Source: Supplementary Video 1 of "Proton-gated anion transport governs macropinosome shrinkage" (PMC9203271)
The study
The authors use primary macrophages grown from mouse bone marrow, from wild-type mice and mice lacking particular chloride transporters, to ask which ion transporters act in the membrane of macropinosomes (large fluid-filled vacuoles taken up from the cell surface) and what they do as these vacuoles mature.

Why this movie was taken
It is the wild-type reference for the live-imaging assay. Macropinosome formation was triggered with the growth factor M-CSF in the presence of 70 kDa TMR-dextran, a fluorescent dye engulfed with the fluid; the cells were washed after 3.5 min. The single greyscale channel shows this dye inside the vacuoles; its brightness reflects dye concentration in the lumen. Cell outlines are not labelled. Spinning disc microscopy at 37 °C, z-stacks with 0.6 µm steps (the movie is probably a projection, but this is not stated for it). One frame per minute, 11 frames; the printed clock runs from 05:00 to 15:00 (min:s after M-CSF addition). Scale bar 5 µm.

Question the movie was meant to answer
What happens to the size and dye brightness of newly formed macropinosomes over this period in wild-type cells?

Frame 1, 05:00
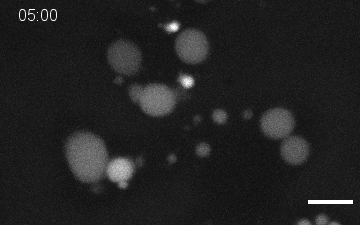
The macrophage has just swallowed large volumes of medium and now holds them as macropinosomes. From other work, M-CSF acts through its receptor, PI3K and Rac to raise actin ruffles that close over extracellular fluid, trapping water, Na⁺, Cl⁻ and, here, TMR-dextran. The 70 kDa dextran cannot readily cross the membrane. If Na⁺ leaves, Cl⁻ or another counter-charge must move too, and water follows the salt. A vacuole losing fluid this way should shrink while its dye becomes more concentrated, whereas fusion adds volume and tubules or vesicles remove membrane. The study asks which ion transporters allow this; this wild-type cell sets the normal course.

At 5 min, 1.5 min after the wash, most large vacuoles are still swollen, about 3–6 µm across, with evenly filled, moderately bright lumens, as expected of little-concentrated medium. Most are smooth and rounded, so their membranes are probably well filled. The population is already mixed: one mid-sized vacuole and two compact ones hold brighter dye, perhaps because they closed earlier or lost fluid faster. Small size alone does not mean concentration, since several small vacuoles are dim, though blur also dims the smallest. Some vacuoles touch, but contact alone does not show fusion. Cell borders are unlabelled, so these may belong to more than one macrophage.

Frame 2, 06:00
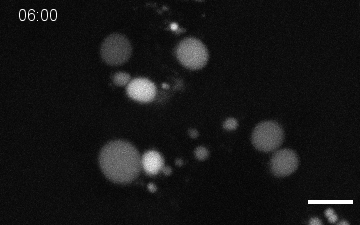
Fluid loss is now visible, and the vacuoles are losing it at very different rates. The central macropinosome shrinks from roughly 4 µm to 3 µm across, about half its volume if it is near-ellipsoidal, while its dextran brightens markedly. This fits water leaving with salt while the dye stays behind. Budding of filled vesicles alone would reduce its size without concentrating the dye. A compact bright vacuole beside it can no longer be identified; it may have fused and delivered dye, or simply moved, but fusion alone cannot explain the shrinkage.

The mid-sized vacuole that was already bright also shrinks and brightens. The largest has become rounder but stays dim, and several others shrink only slightly, so ion and water export probably differs with each vacuole's age or transporter activity. Vacuoles also shift within the cytoplasm, and a dim neighbour that overlapped the central one now looks distinct, so that contact had not ended in fusion.

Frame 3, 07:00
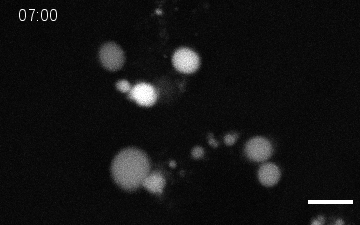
Fluid loss has now spread to nearly all the large macropinosomes, so the slow ones at 6 min were lagging rather than unable to export salt. The two large vacuoles on the upper side of the bright central one each shrink from about 3.4 to 2.8 µm, losing some 45% of their volume if spherical. Their dextran brightens about 1.7-fold, close to what that volume loss predicts if all the dye stays inside. The touching pair shrinks and brightens too, as two still-separate vacuoles. Such parallel change favours ion-driven water export from each vacuole over fusion. The largest loses less of its diameter and brightens only modestly, perhaps because it has less membrane, and so fewer transporters, per unit volume.

One vacuole breaks the pattern: the bright one against the largest is now dimmer, angular and no larger than before. Water loss alone cannot dilute dye, and fusion with the small dim vacuole beside it, no longer distinct, should have enlarged it. It has more probably slipped partly out of focus; loss of dye is the alternative. Its pointed outline suggests slack or pulled membrane, but no clear tubule is resolved.

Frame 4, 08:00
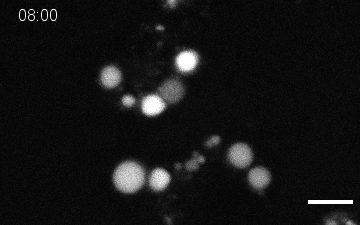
The largest macropinosome, slow until now, is expelling fluid quickly: it shrinks from about 4.4 to 3.4 µm, losing roughly half its volume, and its dextran clearly brightens. This weakens my surface-to-volume explanation for its lag; delayed transporter activation or a later closure now seems likelier. Two upper vacuoles lose about 35–50% of their volume and brighten too, while the touching pair loses only 20–25%, so the rate still varies from one vacuole to the next. The central vacuole shrinks slightly, but its signal is near saturation, hiding further concentration.

The angular vacuole has separated from the largest as a rounder, brighter body, so the two did not merge. Its size and dye are back near their 6 min values, so its earlier dimming was probably partial defocus rather than dilution.

A dim vacuole of about 2.7 µm now abuts the central one where only haze was visible. It probably moved into the imaged volume. Its dye is about as weak as that of the swollen vacuoles at 5 min, which suggests medium that has hardly been concentrated. Small vacuoles cluster nearby, but their lobes remain distinct, so fusion is unproven.

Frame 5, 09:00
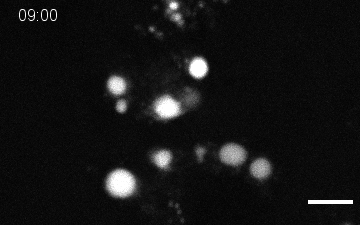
Fluid export continues, most convincingly in the largest macropinosome and in the upper vacuole on the same side of the cluster. The largest shrinks from about 3.4 to 3.1 µm, losing about a quarter of its volume, and brightens strongly to near saturation; the upper one loses roughly 30% of its volume and also brightens. The touching pair lags: one member shrinks slightly, while the other becomes oval with little brightening, perhaps squeezed or pulled, and a gap opens between them.

The central vacuole looks slightly larger, with a blurred fringe, while its dim neighbour fades and narrows from about 2.7 to 1.9 µm. Fusion should have brightened that neighbour and water loss should have concentrated its dye, so defocus or loss of filled vesicles is likelier.

The vacuole beside the largest has moved about 2 µm away and is angular again. Motors may be pulling its membrane, though no tubule is resolved. The small-vacuole cluster has dwindled to one tapered body; its members may have fused or moved out of view. Meanwhile several compact bright bodies have gathered beyond the upper vacuoles, perhaps dye-filled compartments arriving from elsewhere.

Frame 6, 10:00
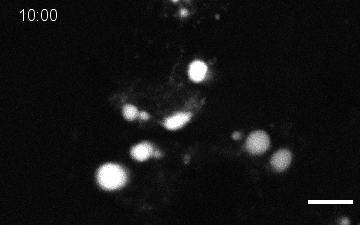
Fluid loss has slowed in several macropinosomes, while movement, reshaping and the first signs of fragmentation now dominate. The largest barely changes diameter and the upper bright one holds its size, although near-saturated signal could hide further concentration. The lagging pair also keeps its volume and brightness while moving some 2–3 µm away from the cluster. Its oval member rounds up, so its deformation at 9 min was temporary.

The central vacuole is stretched to roughly 3.1 by 1.6 µm with tapered ends, suggesting partly emptied, slack membrane being pulled by motors or squeezed by neighbours. Its dim neighbour is now an irregular faint patch with thin strands, so it may be breaking up or lying out of focus. Fine dextran specks and haze have become visible between the vacuoles of both groups; they may be small vesicles or tubules shed from macropinosomes, though no budding is resolved.

The angular vacuole becomes rounder, brighter and slightly larger, with a small lobe against it, through fusion with a concentrated vacuole or return to focus. The small vacuole on the far side of the cluster from the pair moves about 3 µm and shrinks to about 1.7 µm without brightening, now touching its tiny companion; loss of filled vesicles or defocus could explain this.

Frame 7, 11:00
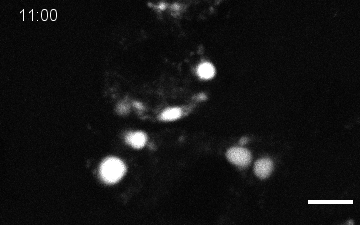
The touching pair resumes losing fluid after two nearly flat minutes: each member sheds roughly 15–20% of its volume and its dextran brightens by more than a tenth, as water loss predicts. The pair also moves back about 2 µm toward the cluster, its larger member oval again and still separate. The largest and the upper bright vacuole shrink only slightly and stay round, so their visible fluid loss is slow.

The central macropinosome's bright body shortens from about 3.1 to 2.6 µm, and a dim, dextran-filled bridge runs some 2–3 µm from it toward the upper bright vacuole, ending in a small swelling. It may be a tubule: in other macropinosomes, shrinkage leaves slack membrane that curvature-sensing proteins draw into tubules [PMC9630563], which leave along microtubules [PMC2576169]. Yet the bridge lies where the dim neighbour has been fading since 9 min, so it may instead be that vacuole's collapsed remnant, and it does not decide between pulling and squeezing. A fainter streak leaves the opposite end, toward the small touching vacuoles.

Of those two, the larger fades into haze and the smaller elongates; defocus or dye export could explain the fading, but water loss could not.

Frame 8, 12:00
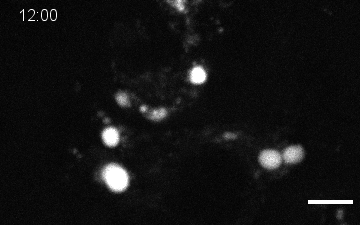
The largest macropinosome and the vacuole near it lose almost no visible fluid this minute, while the central one now seems to be losing contents or breaking into smaller compartments. Its body shortens from about 2.6 to 2 µm as its dextran signal falls sharply, and faint specks lie along roughly the path of the earlier bridge. This fits a tubule or collapsed neighbour that fragmented, without proving it. Water loss cannot dim the dye, and shedding filled tubules need not dilute what remains, so the body may have flattened, fused with dilute fluid or left focus. The small bright body at its other end lies close to where the small elongated vacuole was and is probably the same one.

The vacuole beside the largest moves almost 3 µm around it, keeping its distance, and loses its side lobe; small dim bodies now lie close by, so the lobe may have detached. The largest becomes oval without clear volume loss. The lagging pair still shrinks, by about a tenth, with slight brightening. It reverses again, travelling over 3 µm outward, probably by opposing microtubule motors. Its members press together yet remain separate, so contact still has not led to fusion.

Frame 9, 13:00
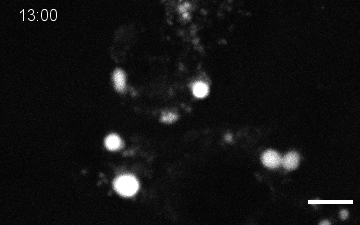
Fluid loss picks up again in several macropinosomes. The pair's larger member narrows from about 2.3 to 2.1 µm, roughly a quarter of its volume if near-spherical, and its dextran brightens slightly, as water loss predicts; the smaller member changes little. They press closer, but a waist still divides them. The largest shrinks from about 3.0 to 2.7 µm, also about a quarter of its volume, and the vacuole near it narrows too, though saturation hides any further concentration in both.

The central vacuole stays dim and irregular as it moves about 1.3 µm, so its lost signal was not a one-frame flicker; dilution, flattening or loss of contents remain possible. The small bright body at its end is gone. Meanwhile the faded vacuole beyond it moves about 2 µm away, brightens and stretches to roughly 2.4 by 1.3 µm. It may have fused with that body, but refocusing is equally plausible. Faint specks are scattered near several vacuoles, perhaps small vesicles derived from them, though no budding is seen.

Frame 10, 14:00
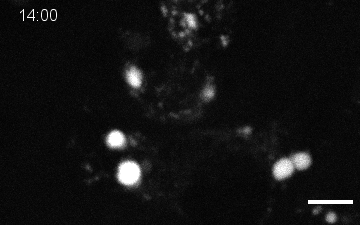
One concentrated macropinosome is no longer visible as such: the round, near-saturated upper vacuole is replaced by a much dimmer body with a short tail, about 1 µm from its place. Salt and water loss cannot cause this. It may have lost contents, fused with dilute fluid or left the imaged volume. A faint trail on the same side of the bright vacuole at 13 min favours a body that was already there. Alternatively, the dim body is the central vacuole, moved about 5 µm, and the bright one has left view; one-minute sampling cannot decide.

At the central vacuole's site, only faint streaks and specks remain. They form part of an arc between the dim body and the elongated vacuole opposite, which fits small vesicles or tubules around an unlabelled organelle, perhaps the nucleus. Relocation remains possible, so fragmentation is not proven.

The elongated vacuole becomes plumper and brighter, through fusion or refocusing. The largest moves over 1 µm with little volume change. The pair rotates without fusing. Its members do not clearly shrink further, but both brighten slightly, so the fluid they have lost has not been regained.

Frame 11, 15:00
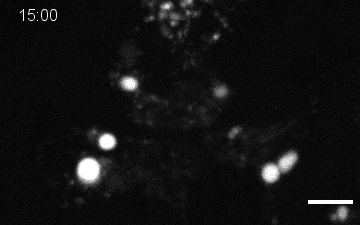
The surviving macropinosomes are now compact and concentrated, so transport and reshaping dominate over fluid loss. The largest travels about 4.5 µm while staying near 2.7 µm across, and a dim companion keeps the same position beside it, suggesting tethering or a shared microtubule-based pull. Compared with about 4.4 µm at 7 min, it has lost about three-quarters of its volume if spherical and is now saturated, strong evidence for salt and water export.

The elongated vacuole contracts from about 2.2 by 1.6 to 1.8 by 1.5 µm while its dextran brightens slightly to near saturation. This fits renewed water loss, though rotation toward the viewer could contribute.

The pair moves back about 1.5 µm; one member stretches while the other narrows and brightens to near saturation, but they remain separate. The dim body loses its tail and rounds up. The missing bright vacuole does not reappear, so its loss was not one frame's defocus, but its fate stays unknown. Fine dextran specks become more numerous around the vacuoles, which fits continuing vesicle or tubule formation, although no vacuole is seen releasing them.

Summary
M-CSF makes the macrophage trap medium in macropinosomes. Other work shows that exporting Na⁺ and Cl⁻ draws water out [PMC9630563], leaving the large dextran behind. At 05:00 most large vacuoles are swollen and moderately bright. By 08:00 nearly all have shrunk and brightened, as water loss predicts, though at different times: the central one began by 06:00 and the largest sped up at 08:00. Fluid loss then slowed but continued. The largest shrinks from about 3.1 µm at 10:00 to 2.7 µm at 15:00, and the pair, flat from 08:00 to 10:00, narrows and brightens again from 11:00. From 10:00 reshaping becomes prominent and fine dextran specks appear between the vacuoles. The central vacuole stretches, shows a dim bridge at 11:00 that may be a tubule or a fading neighbour's remnant, dims at 12:00, and is unidentifiable by 14:00, when the upper bright vacuole is also no longer recognisable.

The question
Wild-type macropinosomes shrink substantially while their dye brightens, most rapidly before about 09:00. If my tracking is correct, the largest goes from about 4.9 to 2.7 µm and the larger pair member from about 3.5 to 2.0 µm, each losing roughly 80% of its volume. The movie answers the question clearly in direction, shown by 05:00, 08:00 and 15:00, but only partly in amount. Saturation hides further concentration and makes the brightest vacuoles look slightly too large, one-minute sampling makes some identities uncertain, and the central vacuole later dims. Shrinkage with concentration supports fluid export, but this movie does not identify the ions or transporters.

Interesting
First, brightening tracks volume loss closely at first, then falls behind it. Between 06:00 and 07:00 the two upper vacuoles brighten about as much as their shrinkage predicts. By 13:00 the larger pair member has lost about three-quarters of its 06:00 volume, predicting roughly fourfold concentration, yet brightens only about 2.8-fold. Loss of filled vesicles alone would not lower concentration; self-quenching, bleaching, fusion with dilute fluid or a nonlinear display could contribute. Confidence is moderate; calibrated, unsaturated 3D intensity would test it.

Second, the pair stays close for ten minutes, separating and rejoining without visible fusion. Its members may share a tether or track but lack fusion machinery. Non-fusion is fairly certain, the cause a guess. Two dextran colours would reveal content exchange; Rab5 and Rab7 reporters would show their maturity.

Third, small dextran-positive bodies multiply from 10:00, after the fastest shrinkage: away from the large vacuoles roughly 8 are detectable at 07:00–08:00, 45–50 at 10:00–13:00 and about 100 at 15:00, some in arcs or rings. They may derive from macropinosomes through tubulation, or have moved into view. The increase is fairly certain, its origin is not. Faster imaging with a membrane marker, with and without microtubule disruption, would test this.

